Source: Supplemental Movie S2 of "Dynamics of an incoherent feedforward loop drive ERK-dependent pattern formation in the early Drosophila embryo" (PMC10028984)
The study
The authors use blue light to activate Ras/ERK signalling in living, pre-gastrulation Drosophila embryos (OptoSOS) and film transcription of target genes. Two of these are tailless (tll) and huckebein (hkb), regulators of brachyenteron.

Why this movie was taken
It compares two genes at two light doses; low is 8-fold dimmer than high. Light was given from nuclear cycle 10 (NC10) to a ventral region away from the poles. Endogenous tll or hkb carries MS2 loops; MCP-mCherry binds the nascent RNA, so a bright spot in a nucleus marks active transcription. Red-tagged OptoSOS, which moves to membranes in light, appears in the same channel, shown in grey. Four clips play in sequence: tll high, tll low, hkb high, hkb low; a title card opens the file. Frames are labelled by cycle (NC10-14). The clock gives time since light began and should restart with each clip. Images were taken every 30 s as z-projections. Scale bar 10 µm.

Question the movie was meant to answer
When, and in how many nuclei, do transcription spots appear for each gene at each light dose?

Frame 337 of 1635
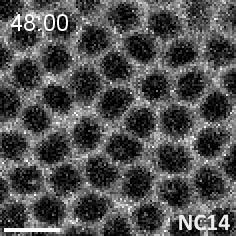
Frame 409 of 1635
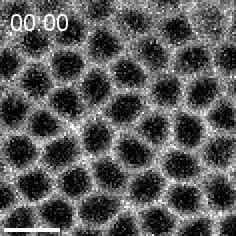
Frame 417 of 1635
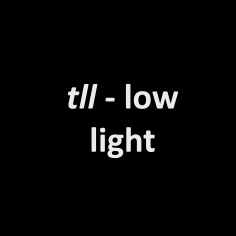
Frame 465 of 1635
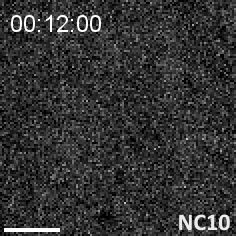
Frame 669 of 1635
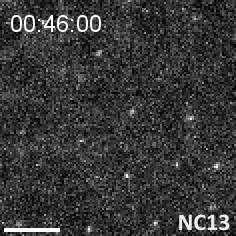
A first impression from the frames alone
Tll output in NC14 looks inverted with dose: shorter and sparser under high light. Seen: under high light at least five spots are trackable among about 45 nuclei, and tll is silent about three minutes after daughter nuclei form. Under 8-fold dimmer light about ten are trackable among about forty nuclei, over twenty runs of signal occur, and the last ends about nine minutes after nuclei begin to re-form. The NC13 stills also show clearer spots at low light (43:00) than at high light (31:00). The hkb windows (about nine minutes high, six low) make tll-high the outlier. Inference: strong ERK may trigger faster negative feedback or induce a tll repressor, so that dose sets the length of the response as well as its onset. Competing explanations are embryo variation and the brighter, noisier cytoplasm of the high-light embryo, which could hide weak spots.

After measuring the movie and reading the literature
Apparent inverted tll dose response fails replication
In one fly embryo under bright light the gene tailless seems to stay on more briefly than in one embryo under dim light, but part of the gap is poorer spot visibility, and the paper's counts over about four embryos per dose show no such reversal.

The first reader saw tailless (tll) transcription in early nuclear cycle 14 as sparser and shorter under bright light than under 8-fold dimmer light, and suggested that strong ERK signalling shuts tll off. What this dose claim needs first is replicate embryos at both doses. The movie has one embryo per dose, and the paper's replicates came out against the claim: Fig S2C gives about 53% high and 53% low at 0-5 min, 56% and 38% at 5-10 min, 14% and 5% at 10-15 min, from 4-5 embryos. Fig 2C gives about 75% and 64%, four embryos each. The paper does not test high against low, so this shows no inversion rather than a proven rise with dose.

In the pixels, peak spots per frame are alike at 3.5-4.5 sd (20 high, 21 low at 4 sd), but 8 and 12 at 5 sd. High light is not silent at three minutes: 8 of 16 tracks end at 5 min or later. A milder difference is real in these two clips. From 5 to 10 min the low clip has more excess spots at all four thresholds, and it outlasts the high clip at three of four. Tracks number 16 against 31 at 4 sd, in about 30 nuclei each.

Detection is unequal. Low-light spots pasted into nuclei are recovered in 59% and 54% of trials in the high clip, and 70% and 82% in the low clip. Raising the low clip's noise to match cuts its tracks from 31 to about 22 at 4 sd and from 16 to 11 at 4.5 sd. It stays above high (16 and 5) in all 12 runs; at 5 sd the two overlap. Noise thus explains about half to two thirds of the gap. The rest may be a truly shorter or dimmer pulse in this embryo.

Two further high-light tll embryos in Movie S4, with light started later, show 34 of 42 and 36 of 43 nuclei active near 5 min and almost none by 10-11:30. My detector follows these pulses in step with the authors' masks, so it can see a pulse of about ten minutes. Neither is sparse and short. No other movie shows tll under low light.

Seen: one high embryo with an earlier tll decline. Untested: whether dose, OptoSOS level, feedback or a repressor causes it. Known feedback in this pathway acts at Torso, upstream of OptoSOS. The nearest paper is the source itself, which shows a dose-inverted duration for byn, explained by delayed Hkb, not for tll. Nothing general is left as new.

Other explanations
1) Real dose inversion by negative feedback or an induced tll repressor (about 4%). For: earlier decline in 1 high embryo, surviving noise matching at 4-4.5 sd. Against: Figs S2C, 2C, S1A and both S4 embryos. Mechanism untested: no ERK sensor or feedback mutant is in the movie.

2) Embryo variation as the larger part, with a really shorter or dimmer pulse in this high embryo (about 55%). For: residual gap after noise matching, S4 durations, and the paper's statement that OptoSOS level varies between embryos. Against: it does not explain the lower recovery of pasted spots.

3) Detection loss as the larger part: noise, bright cytoplasm, display scaling, compression (about 35%). For: checks. Against: the residual gap. The original uncompressed stacks, which would settle 2 against 3, are not available.

4) Clock or stage misalignment (about 5%). The low clip reads 12:00 in NC10, and its NC14 label appears at 55:00, about 1.5 min after nuclei do; I aligned on nuclear re-formation by eye (about 0.5-1 min uncertainty), less than the roughly 5 min gap at 4-4.5 sd.

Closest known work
PMC10028984 (source, opened): nearest. Same gene, doses and stage in replicate embryos; tll is an NC14 pulse at both doses with no inversion. It does report an inverted duration for byn (transient under high light, sustained under low), explained by delayed Hkb. Left as new: nothing beyond an earlier decline in 1 embryo.

PMC12356409 (passages opened): ERK-pathway negative feedback in this embryo, but at the Torso receptor, upstream of OptoSOS; no dose-inverted tll in the passages read.

PMC13252119 (passages opened): cites a tll pulse after ERK stimulation; no inverted tll duration in the passages read.

PMC10482391 (published version): could not be opened.

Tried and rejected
Fixed grey levels of 25 and 35 only count noise. A threshold set by whole-image noise gives up to 6 (high) and 14 (low) spots at 5 sd; measuring noise inside nuclei gives 8 and 12 at 5 sd and near-equal peaks at 3.5-4.5 sd, so the choice of threshold shrinks the gap but does not abolish it at 5 sd. My first draft said it vanished and called the result an artefact; both were too strong. Late-NC14 null tracks (3 or more frames, 16-17 frames): 2 high and 4 low at 4 sd, 1 and 1 at 4.5 sd, 0 and 0 at 5 sd, so part of the 4 sd gap is false tracks in the low clip. hkb clips: 32 tracks high and 8 low at 4 sd. Fig 2B could not be matched to a movie frame. Five literature searches found no report of dose-inverted tll duration.

